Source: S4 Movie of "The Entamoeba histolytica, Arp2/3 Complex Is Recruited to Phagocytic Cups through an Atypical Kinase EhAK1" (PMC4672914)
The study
The authors work on Entamoeba histolytica, the parasite that causes amoebiasis. They study EhARPC1, one subunit of the actin-branching Arp2/3 complex, using imaging, protein-binding tests and changes in its expression, and ask what it does in the living amoeba, including during uptake of red blood cells.

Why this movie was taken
It is part of the expression-knockdown tests. The trophozoites (strain HM-1:IMSS) carry a tetracycline-inducible construct expressing the EhARPC1 gene in antisense orientation, meant to lower EhARPC1; the text describes the motility comparison as made in tetracycline. A companion movie shows cells with the empty Tet-O-CAT vector as control. Single panel, grey transmitted-light image (it looks like DIC, but the caption does not say); no fluorescent marker is shown. Cells sit in a glass-bottom dish; the methods give 37°C. 180 frames, about 10 ms apart; the printed clock runs from 0 to 1.79 s. Scale bar 10 µm.

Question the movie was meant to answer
How do amoebae expressing antisense EhARPC1 RNA move, if at all, and how does this compare with vector-only cells?

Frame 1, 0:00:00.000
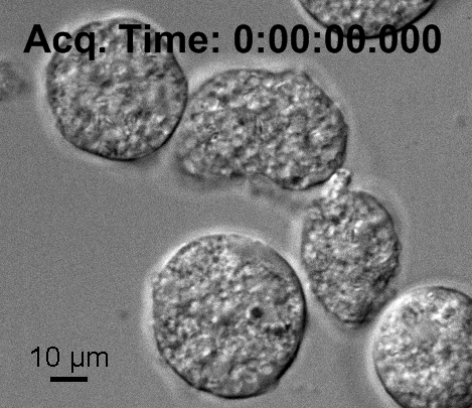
These Entamoeba histolytica trophozoites normally crawl by coupling an actomyosin cortex to a fluid, granule-packed endoplasm. In this species, myosin II contraction pressurises the cytoplasm, membrane bulges forward as a clear bleb where the cortex weakens or detaches, endoplasm streams in, and actin rebuilds beneath the new membrane, while the rear gathers into a uroid. Arp2/3 nucleates branched actin, and EhARPC1 is one of its subunits. Antisense RNA should lower EhARPC1, so the movie tests whether amoebae with less of it can still form protrusions and translocate.

At the start, the cells differ in polarity. Three of the amoebae seen most fully or at the edge are round and smooth-edged, without an obvious front or rear, as expected of weakly polarised or loosely attached cells. Two between them are elongated; one bears a narrow, granular knob against its neighbour, possibly a uroid or a contact-associated protrusion. The large round cell nearest them has a granule-poor crescent under its margin, perhaps hyaline ectoplasm or an early bleb. Vesicles and granules fill every cell, offering natural tracers of streaming. One frame cannot show motion, and knockdown in individual cells is unmarked, so roundness cannot yet be attributed to EhARPC1 loss.

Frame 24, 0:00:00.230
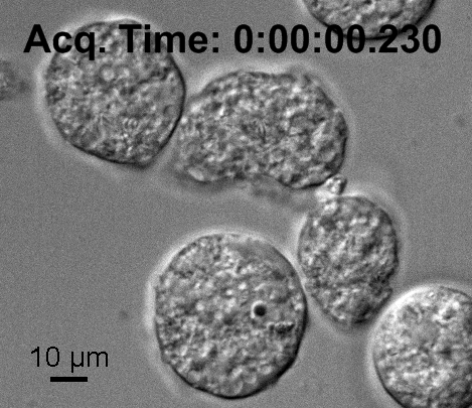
The amoebae are still actively deforming, so whatever EhARPC1 remains is compatible with cortical force and local protrusion. The round trophozoite beside the larger elongated cell loses its symmetry: its far margin straightens while the side facing the gap bulges progressively into a blunt, granule-filled corner, about 2 µm outward. This is probably pressure-driven, with cytoplasm pushed toward a weaker stretch of cortex; no clear hyaline cap precedes the granules, so a classic bleb is not shown.

The smaller elongated amoeba draws down its granular knob as the body beneath rounds up, and a notch forms in its flank near the opposite end. That fits a contracting uroid-like rear, though a tilt out of focus could contribute. Its granules reshuffle, while the round cell at the edge barely changes.

Nobody has yet translocated. At the printed clock, the bulge would advance near 10 µm/s, about the speed measured for a normal protrusion in this species (9.2 µm/s, PMC5569094), so its pace alone shows no loss of force.

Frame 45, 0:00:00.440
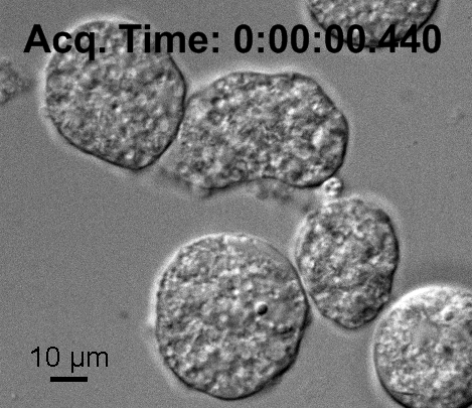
The large elongated trophozoite blebs locally, without translocating. At the end nearest the round cell's blunt corner, a smooth, granule-free bulge roughly 5 µm across pops out between 0.36 and 0.38 s and then holds its size to about 0.43 s. So sudden an onset, with a clear interior, fits membrane lifted off a weak patch of cortex by cytoplasmic pressure. This cell's granules shift in the same instant while those of the round cells stay put, as expected if its own endoplasm moves. About 3 µm in 20 ms would be far faster than the 9 µm/s reported for protrusions here (PMC5569094), so the printed clock probably runs short. By 0.44 s the bleb is no longer distinct; it may have retracted or simply left focus.

Granule patterns change in every cell from 0.40 s, including in cells whose outlines barely move. A focal shift or a gap in the recording explains this better than simultaneous streaming.

The neighbouring round cell keeps its granule-filled corner. The smaller amoeba's flank notch becomes shallower while its knob persists as a compact bead, which weakens my reading of a contracting uroid. The large round cell stays in place, and its hyaline crescent does not grow into a pseudopod.

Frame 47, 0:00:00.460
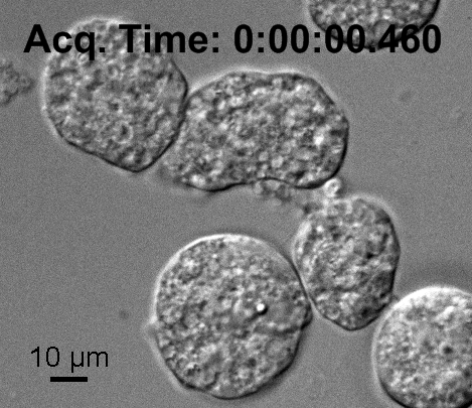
The trophozoites hold their shapes and positions over these 20 ms. A refractile inclusion in the large round amoeba, probably a droplet or vacuole, reverses its shading without moving sideways while granule patterns change in every cell, so the focal plane has shifted and this is not evidence of streaming.

The new plane does clarify the gap between the two elongated cells. Granular, vesicle-like material along the larger cell's concave flank sharpens as the bead near the smaller one blurs, so the two lie at different heights. They seem to form a discontinuous string, perhaps shed membrane, uroid material or adherent debris, making the bead less certain as part of the smaller amoeba's own rear.

The large round cell shows small projections on opposite margins, more distinct than before. The one away from its neighbour was already faintly present, so I would not call either a new bleb. Its hyaline crescent still does not advance, and nothing here separates slow motility from too short an interval.

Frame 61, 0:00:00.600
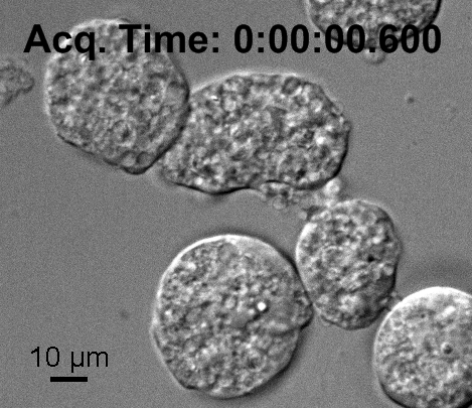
The trophozoite at the top edge blebs: between about 0.51 and 0.54 s a smooth, clear, hemispherical bulge some 6 µm across swells from its margin, and it is still there at 0.60 s without granules inside. The cells that stay still keep the same granule pattern meanwhile, so this is a real protrusion and not a change of focus. Cytoplasmic pressure has probably lifted membrane off a weak patch of cortex, so antisense cells can still start blebs.

No cell translocates. The round cell keeps its blunt corner, where two rounded vacuoles now lie almost against the membrane. Endoplasm therefore seems to fill the protrusion to its edge, which supports the earlier reading that it lacks a clear hyaline cap. The material between the elongated cells now resolves into ring-edged, vesicle-like bodies a few micrometres across, which makes shed membrane or surface vesicles more likely than shapeless debris, though their origin remains unseen.

The large round amoeba's outward point, away from its neighbour, shrinks steadily through the interval, probably by retraction, while its projection against the smaller amoeba persists as a low dome holding small vacuoles. Its hyaline crescent does not advance, so no productive pseudopod is apparent.

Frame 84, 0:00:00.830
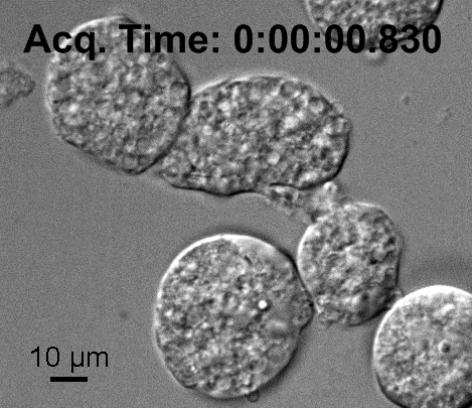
The trophozoites keep adjusting their surfaces in place, with no net displacement or advancing front. The smaller elongated amoeba shortens by roughly 2 µm and becomes more compact, while its end touching the large round cell turns blunter and puts out a small rounded tip near 0.65 s. Mild cortical contraction could do this. The quick changes near 0.65 s are confined to this contact, and granule patterns in the other cells alter only slowly, so no sudden focal change explains it, although a slow drift of focus could add to the slower rearrangement.

The top-edge cell's bleb persists, granule-free, and blurs somewhat without the cell following it. In other work, some blebs of this species retract without producing movement and others fill with endoplasm (PMC5569094); this one has not filled.

A ring-edged body about 3 µm across appears at the large round cell's lower margin by 0.64 s and persists without enlarging. It could be a small bleb or a vesicle lying against the cell; no granules visibly enter it. The hyaline crescent still does not advance. The other round cell retains its blunt corner although its paired vacuoles become less distinct. Reduced EhARPC1 may limit productive pseudopods, but this interval cannot establish that.

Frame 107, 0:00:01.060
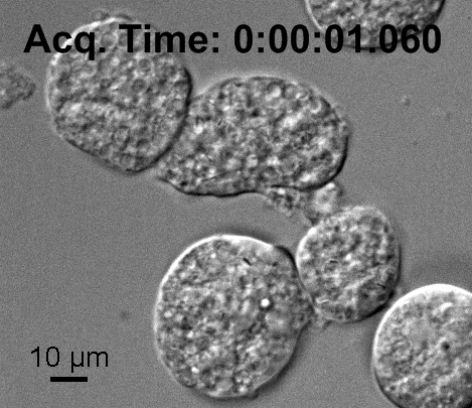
The smaller amoeba continues to round up, losing its angular, granular end beside the large round cell and taking on a smooth, nearly circular outline by 1.06 s. Cortical tension drawing in a weakly attached cell would do this, and its continuation strengthens the earlier reading of mild contraction. Its granules move away from the bead-bearing side as that side draws down, by nearly 2 µm on average, while the other cells' granules show little net movement, so the change belongs to this cell.

The top-edge amoeba loses its bleb, which shrinks from about 0.9 s and is gone by about 1.0 s. It never visibly took in granules and drew no cell body after it, so this is a bleb that probably retracted without being converted into a front.

The large round trophozoite develops a shallow shoulder where its hyaline crescent faces the smaller cell. The crescent's own margin holds, or creeps outward by less than 1 µm, as the neighbour's flank rounds away from it; the crescent is neither retracting nor sending out a pseudopod. The ring-edged marginal body fades without having taken in granules. In the gap, a translucent vesicle-like body becomes rounder and broader; it may be swelling or simply coming into focus. All cells stay in place.

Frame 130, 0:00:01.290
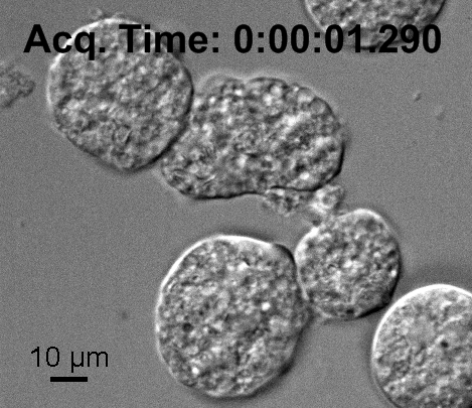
The large elongated trophozoite is now the most active cell, and it makes a distinct bleb. Its tapered end beside the neighbouring round cell first draws back by about 1.5 µm near 1.16 s and stays rounded, while a small notch splits the margin away from the gap into two lobes. Between 1.25 and 1.27 s the lobe nearest the round cell lifts by roughly 2 µm as a smooth dome about 10 µm wide, with a granule-free space between the new outline and the old granular edge; by 1.29 s granules have barely begun to enter. Membrane has probably been pushed off a patch of cortex by cytoplasmic pressure. The sudden rearrangement is almost confined to this cell, with the stationary cells unchanged, so it is not a new focal plane. This cell's endoplasm also begins to drift toward the round cell.

Bleb initiation therefore survives in at least this antisense cell, but no front follows within the interval.

The smaller amoeba stays nearly circular, so its rounding has been sustained. The large round cell keeps its hyaline crescent and shoulder. The translucent body in the gap shows a ring but no further growth, arguing against swelling.

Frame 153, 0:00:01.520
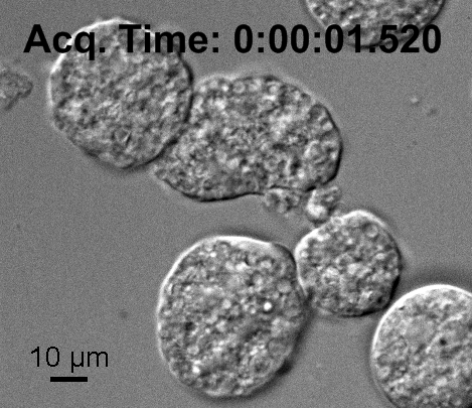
The large elongated trophozoite fills its bleb and forms another, and its body begins to follow. Granules enter the clear dome nearest the round cell from about 1.30 s and reach its margin by about 1.35 s, after which the notch beside it shallows. This is how a bleb becomes ordinary cell body: endoplasm flows in, and a new cortex probably forms beneath the membrane. From about 1.46 s a second clear outline lifts roughly 2 µm off the middle of the same margin, and granules are moving into it by 1.52 s.

The end beside the round cell reaches about 2 µm further along that neighbour between 1.37 and 1.39 s, tapering again, while the opposite end draws in by 1–2 µm. Granules on the gap-facing side stream toward the extending end by up to 4 µm, against about 1.5 µm or less in the neighbouring round cells. Extension, streaming and retraction of the far end together are a small step forward, though no dominant pseudopod forms. The vesicle-like body in the gap drifts the same way as this cell, so it may be attached to it.

The smaller amoeba remains compact, though slightly angular, and the large round cell's hyaline crescent forms no pseudopod.

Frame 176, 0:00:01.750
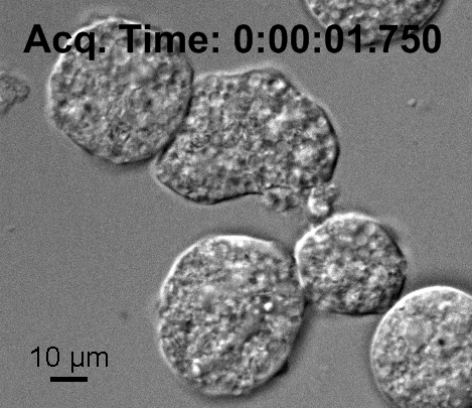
The large elongated trophozoite turns its latest bleb, on the margin away from the gap, into a blunt, granule-filled corner. Granules and vacuoles occupy the lobe by about 1.56 s, and it then sharpens mainly because the flank beside it draws in and becomes slightly concave, not because the tip advances much further. A low, clear rim lifts again between the corner and the round cell from about 1.60 s, another shallow separation of membrane from cortex. Endoplasm still streams toward the round cell, by up to about 4 µm on the gap-facing side, while the far end draws in by about 1 µm and the gap-facing margin pushes out. The cell is thus shifting slowly, but its pressure is spent on several low blebs around the margin and none becomes a single leading front.

The smaller amoeba broadens by about 1 µm toward the edge cell and loses height, so its rounding was not a one-way contraction. A faint outer contour above the round cell could be a small bleb or defocused membrane.

These amoebae can still bleb and deform, and only one shows even a slight shift of its body. Impaired directed movement after EhARPC1 reduction would fit, but no control is shown here.

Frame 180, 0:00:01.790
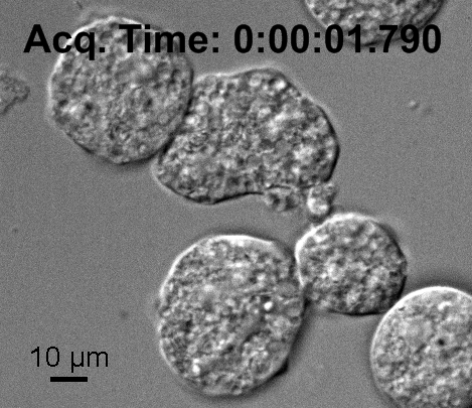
The trophozoites hold their outlines over these last 40 ms. The large elongated cell keeps its blunt corner without extending it, while its granules continue to creep toward the round cell and those of the stationary cells do not, so slow streaming persists.

Across the movie, pressure still lifts clear blebs from two of these amoebae, and cortical tension still rounds another, so actomyosin force is not lost. What is missing is a bleb that becomes a lasting front: one vanished without filling, others filled and merged into the margin, and the most active cell shifted by only about 3 µm after 0.47 s. This fits a role for branched actin, and so for EhARPC1, in consolidating a leading edge.

The clock cannot excuse the stillness. In the vector-only movie, with the same frame count and printed interval, one amoeba drives its front about 50 µm in 1.1 s of clock and pulls its body after it. That is far above the roughly 1 µm/s measured for stimulated trophozoites (PMC6117912), so the true intervals are probably much longer than printed. One round vector cell also stays nearly in place, so cells vary.

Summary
Trophozoites crawl when actomyosin contraction pressurises the endoplasm, membrane advances where the cortex yields, and new actin, partly Arp2/3-branched, consolidates the front. Here the amoebae still make blebs, but none becomes a lasting front. The large elongated cell lifts clear blebs at about 0.37, 1.26 and 1.46 s; granules fill the last two, and the third becomes a blunt corner. The top-edge cell blebs at about 0.52 s and loses the bleb by 1.0 s without filling it. One round cell pushes out a granule-filled corner by 0.46 s and is nearly round again by 1.52 s. The smaller amoeba draws in from about 37 µm long to about 27 µm. From about 1.2 s, endoplasm in the large elongated cell streams toward its round neighbour; between 0.47 and 1.79 s its far end draws in and its gap-facing margin advances, each by about 3 µm. The large round cell and the edge cells stay almost in place, and the hyaline crescent makes no pseudopod. A single focal shift, at 0.40–0.47 s, changes every cell's granule pattern at once; later rapid changes belong to individual cells.

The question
Amoebae carrying the antisense construct bleb and remodel locally but show no sustained, directed locomotion; the most active shifts by about 3 µm. In the vector-only movie, with the same 180 frames and printed clock, one amoeba extends its front about 50 µm in 1.1 s of clock with its body following, and others push out broad lobes, although one round cell hardly moves. Motility in this antisense field is therefore much lower, in line with a need for EhARPC1 in turning protrusions into a front. In other work, the Arp2/3 inhibitor CK-666 also slowed trophozoites on uncoated glass and left fewer elongated cells (PMC11302856). The limits are one field per line, crowded cells, and no measure of EhARPC1 in these cells. The vector cell's speed would be far above the roughly 1 µm/s measured elsewhere (PMC6117912), so the printed intervals are probably much too short; relative motion can be compared, absolute speeds cannot.

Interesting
1. Blebs start and fill but do not become a front (0.37–1.56 s). Pressure and membrane detachment may need little EhARPC1, while consolidating one dominant protrusion needs more. High confidence in the blebs, low in the mechanism. Test: image membrane and F-actin markers together in both lines, with and without myosin inhibition, and count blebs that retract, fill or persist.

2. The smaller amoeba compacts while its neighbours change less. It may be losing substrate adhesion, with cortical tension rounding it up. High confidence in the rounding, low in the cause. Test: interference reflection imaging of contact area, plus detachment assays.

3. Vesicle-like bodies persist in the gap between the elongated cells, and late in the movie one drifts with the larger cell. They could be uroid membrane still attached to it, debris or, more speculatively, remains of a cytokinetic bridge. Low confidence. Test: label surface lectin and membrane, follow the cells from division, and count nuclei in knockdown and vector cells.

